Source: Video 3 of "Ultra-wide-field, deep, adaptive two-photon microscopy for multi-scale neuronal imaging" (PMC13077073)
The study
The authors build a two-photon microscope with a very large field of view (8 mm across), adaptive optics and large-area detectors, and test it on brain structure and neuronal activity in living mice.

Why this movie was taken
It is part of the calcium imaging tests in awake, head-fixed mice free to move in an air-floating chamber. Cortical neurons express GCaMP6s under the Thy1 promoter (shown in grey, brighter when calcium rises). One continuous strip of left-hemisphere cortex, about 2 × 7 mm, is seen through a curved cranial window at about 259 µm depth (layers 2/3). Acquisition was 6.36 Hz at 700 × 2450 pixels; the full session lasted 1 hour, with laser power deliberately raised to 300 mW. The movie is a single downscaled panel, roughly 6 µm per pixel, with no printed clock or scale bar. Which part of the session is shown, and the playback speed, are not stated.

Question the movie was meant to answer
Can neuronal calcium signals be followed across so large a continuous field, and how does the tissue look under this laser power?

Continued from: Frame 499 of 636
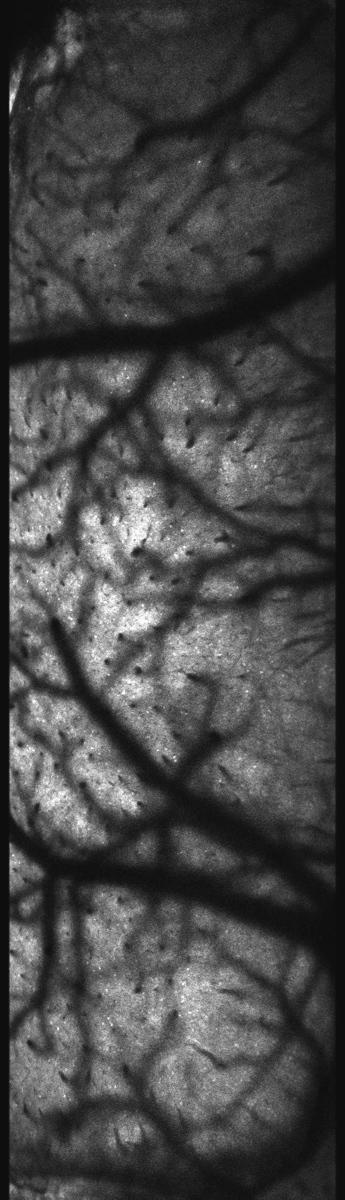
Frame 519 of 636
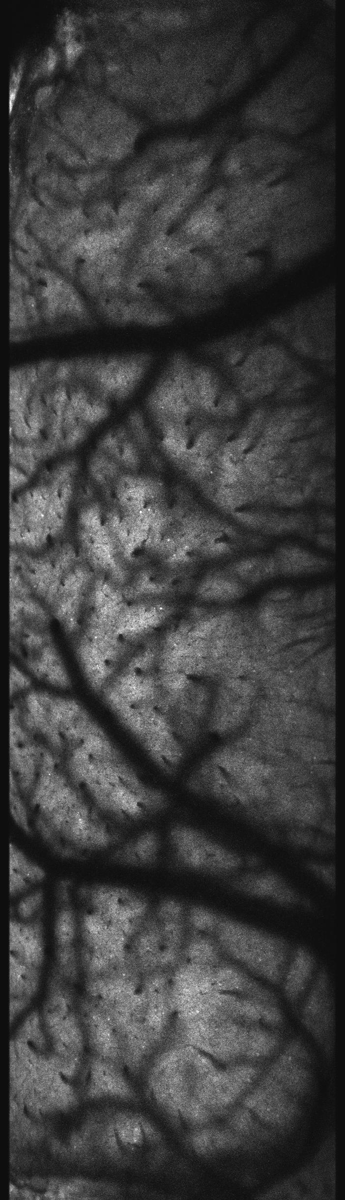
Central layer 2/3 cortex holds its surge briefly, then winds down unevenly: the neuropil weakens at first, partly recovers, then drops more steeply late in the interval, along the long side where the surge was strongest as well as across the rest of the centre. Shared synaptic input probably persisted at a declining level before falling away, since GCaMP6s decay alone would not be expected to speed up late.

Many neurons stay lit through this decline, in a changing set, until the steep drop, when most fade together. Just before that drop a group of cells brightens beyond the large transverse vessel for about one sampled frame, so this late firing may reflect a brief input shared across regions, although one coincidence is weak evidence.

Now only a few central cells stand out. Cortex toward the curved loop has dimmed too, by about half as much as the centre in proportion, while neuropil beyond the transverse vessel is slightly brighter, which disfavours a uniform laser change. Vessels look unchanged, and the surge has again reversed without visible injury.

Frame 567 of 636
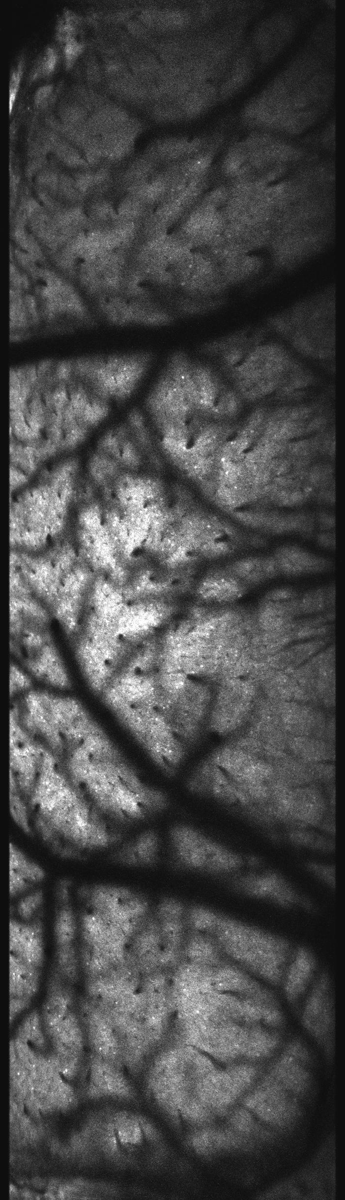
Central layer 2/3 cortex recovers into a strong, cell-rich bout of activity, quiets, flares briefly and then surges. In the first bout many neurons light up around the oblique vessel's tip and across the neighbouring tissue while neuropil climbs by about a third, dips and climbs again; both fade into a lull. A short flare of neuropil and cells follows, drops within a frame or two, and then gives way to the current surge, in which neuropil along the usual long side is brighter than in the first bout and many soma-sized points are lit within it.

Cells and neuropil therefore rise and fall broadly together here. Incoming axons and dendrites probably add much of the glow, but local neurons clearly fire during both bouts. In the dip between flare and surge, cells remain lit beside the oblique vessel while the neuropil is low, so some firing bridges the two without showing that it triggers the second.

Cortex toward the curved loop brightens and dims with the centre. Neuropil beyond the large transverse vessel is highest in the central lull and falls at the brief flare, but does not dim further at the surge itself. Vessels look unchanged, without visible injury.

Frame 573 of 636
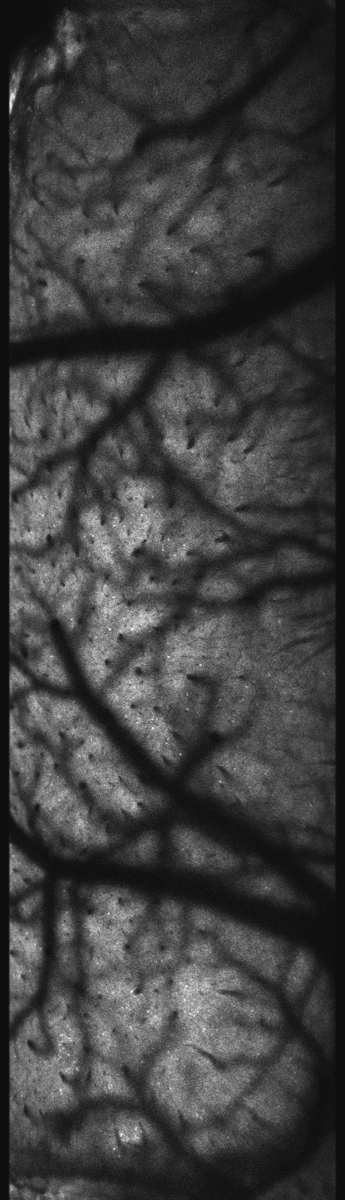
The surge in central layer 2/3 cortex winds down within a few frames. At first the neuropil falls only slightly and soma-sized points become, if anything, a little more numerous; it then drops steeply, most along the usual long side, and the cells fade with it. Midway, the remaining points stand out clearly around the oblique vessel's tip because the background has dimmed, although fewer are lit than a moment earlier. By the current frame most are gone, so their calcium truly fell. These neurons probably stopped firing together as shared input was withdrawn.

The region toward the curved loop lags behind. Neurons light up beside the hooked vessel there and its neuropil holds or brightens slightly while the centre is already falling, then begins to fade by the current frame. A lag of this kind would fit input that reaches or leaves the two regions at different times, and it disfavours a uniform laser change. Neuropil beyond the large transverse vessel stays about level. Vessels look unchanged, without visible injury.

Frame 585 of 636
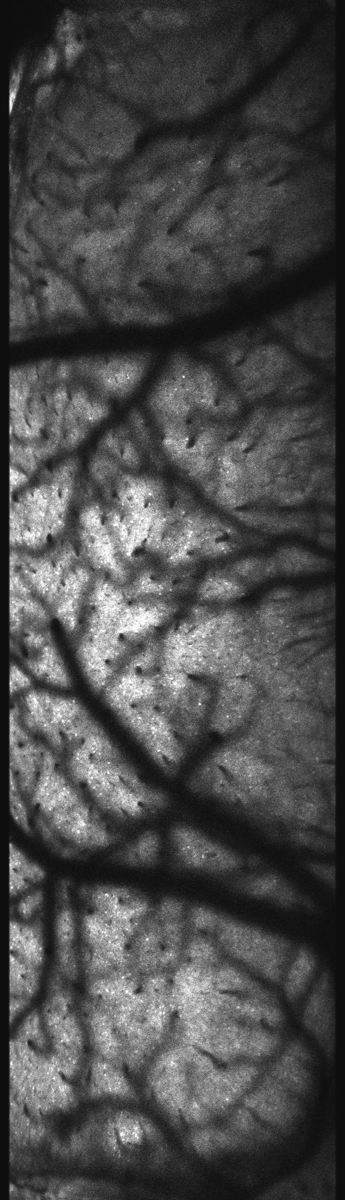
Central layer 2/3 cortex produces a brief bout of cell firing without a surge, falls quiet, and then surges. Soon after the last note, scattered neurons light up near the oblique vessel's tip and across the neighbouring tissue while the neuropil rises only a few percent. Most fade over the next few sampled frames. This looks like sparse firing with little added shared input, and masking cannot explain the fading because the background stays low.

The surge then builds in two steps, a modest rise in neuropil followed by a much steeper one along the usual long side, with many small points lit inside the glow. The cell bout was over before this rise, so it probably did not trigger the surge directly.

This surge reaches well beyond the centre. Cortex between the large lower vessels and the curved loop, quiet just before, brightens strongly, by up to about a third beside the hooked vessel, and many neurons light up there. Shared input therefore seems to recruit both regions together this time. Neuropil beyond the large transverse vessel stays about level. Vessels look unchanged, and the renewed response shows no visible injury.

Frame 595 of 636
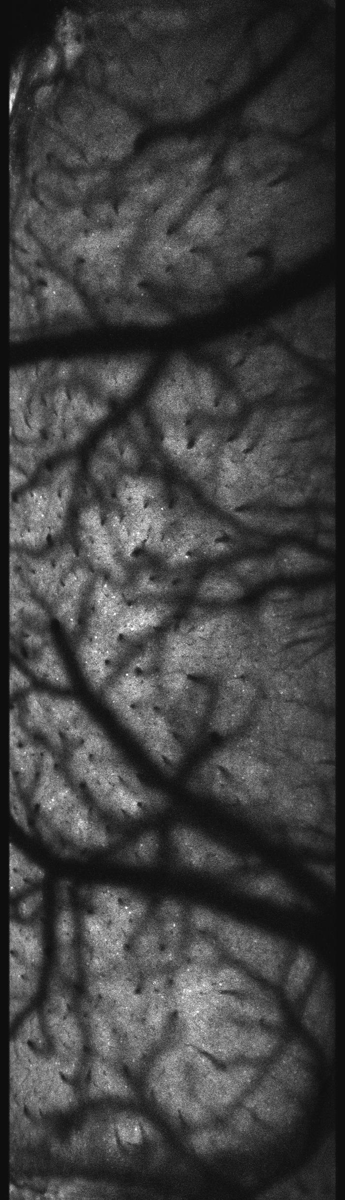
Central layer 2/3 cortex sustains its surge and then lets it go. Neuropil dips slightly, stays bright through most of the interval, then falls clearly by the current frame, most along the usual long side. Shared synaptic input was probably maintained before it waned.

Many neurons are lit around the oblique vessel's tip and among the neighbouring branches from the start of the plateau to near its end, so strong local firing accompanies the glow. Early in the plateau fine texture is smeared and the tissue is displaced by a few micrometres, the largest motion so far, so brain movement distorts the cell pattern at that moment. If the mouse was moving, that would fit the arousal link suggested earlier, but behaviour is not shown. Once the motion has passed the cells are still there. As the neuropil drops most of them fade with it; a few remain bright, through continued spiking or slow somatic calcium clearance.

Cortex toward the curved loop dims with the centre but keeps some cells lit. Neuropil beyond the large transverse vessel brightens slightly, repeating the opposed pattern. The vessel layout is unchanged, with no visible injury.

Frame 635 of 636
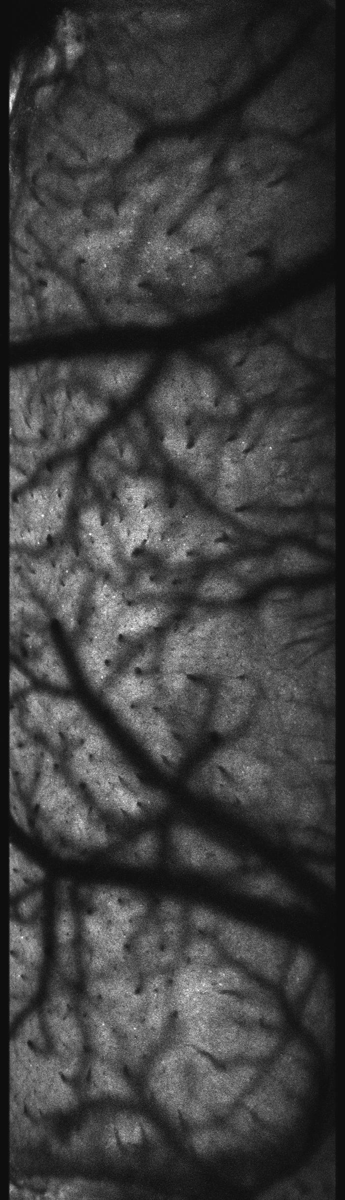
Activity moves again to layer 2/3 neurons beyond the large transverse vessel, toward the window's edge, while central cortex settles into its longest lull. The central cells still lit in the last note mostly fade within a few frames. In the outer territory, neurons light up in a first bout together with a rise in local neuropil, thin out, return in a second series of smaller groups, and after a quieter stretch brighten again in a broader scatter by the current frame. Neuropil there rises only modestly in the later bouts, so sparse local firing probably dominates, as in the earlier episode here. The cells lit in one bout are mostly not those lit in the next, which suggests that separate bouts of input recruit different local groups.

The outer bouts come and go during one central lull, so the two areas do not simply alternate; local input probably shapes their timing too.

Vessels are unchanged, neurons still respond without visible injury, and the quiet central glow is as bright as in the first lulls, so the centre shows no progressive loss of signal. Subtle or slow heating effects over the hour cannot be judged from this clip.

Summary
Layer 2/3 pyramidal neurons report firing through GCaMP6s: spikes admit calcium and the cell body brightens, while neuropil pools calcium from many dendrites and axons, probably including those of distant or deeper cells. Frame 1 is brighter than frame 3 by nearly the same factor everywhere, window edge included, which is technical rather than neuronal. After that, central cortex alternated between lulls and more than a dozen surges (for example 39, 97, 199, 253, 341, 409, 499, 567 and 585), each raising its neuropil by about a third to a half, usually most along the same long side. Soma-sized points multiplied with the surges, but the active set turned over: a fifth to a third of sites lit at one moment were typically still lit two frames later, and around one in twenty after ten. Cortex toward the curved loop followed the centre at lower strength, sometimes lagging (573). Cortex beyond the large transverse vessel had its own bouts (161, 251, 327, 393, 475–483, 597–635), mostly while the centre was quiet. Playback speed is unstated. At 6.36 Hz the 636 frames would last 100 s, and the decay of single cells is compatible with consecutive frames, which would put the longest lull at about 6 s; skipped frames cannot be excluded.

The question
The movie answers the question partly. Calcium activity can be followed across the continuous strip: central surges (199, 499, 585), cells near the curved loop (225, 585) and outer bouts (407, 481, 635) share one field, and soma-sized points brighten and fade on their own schedules. At two or three pixels per soma, tracking the same cell is uncertain, and brief brain motion (587–589) distorts cell patterns.

Under 300 mW, vessels keep their layout and the oblique vessel its width, no lesion appears, and the quiet central glow is as bright at the end as at the start. Bright tissue at the window's edge dims slowly, by roughly a sixth, from bleaching or drift. This argues against gross damage within the clip. It cannot exclude warming, altered firing or slow injury, because its place in the hour is unknown and there is no low-power control or histology.

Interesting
Outer neuropil often dims as the centre surges (253, 341, 409), and across the clip the two are moderately anticorrelated. This could mean competing inputs or a state shift. Display rescaling is unlikely, since the window's edge does not dim at these moments. Confidence is low to moderate: haemodynamics could contribute, other surges (199, 567, 585) show no outer dimming, and outer bouts come and go within one central lull (597–635). Test it with haemodynamics-corrected traces and regional cross-correlation.

Somata and neuropil mostly rise together, but not always: many cells fire with little added glow at 161 and 575. Such bouts may be local firing with weak shared input. Confidence is moderate, limited by masking, out-of-focus light and slight focus change. Test it with soma-targeted GCaMP alongside labelled thalamic or cortical axons.

Surges recur in one territory, possibly following arousal or movement, which drive widespread, uneven cortical activity in other awake mice (PMC11136495). The moments of largest tissue displacement here (111, 177, 227–233, 281–291, 583–589) all fall within central activity, a hint of movement. Confidence is high for recurrence and low for cause. Abnormal synchrony seen in some GCaMP6 lines is brief, under about 200 ms, and was absent in both Thy1-GCaMP6s GP4.3 mice tested (PMC5604087), so it fits these longer surges less well; heating remains possible. Test it with pupil and locomotion tracking, electrical recording and stepped laser power.

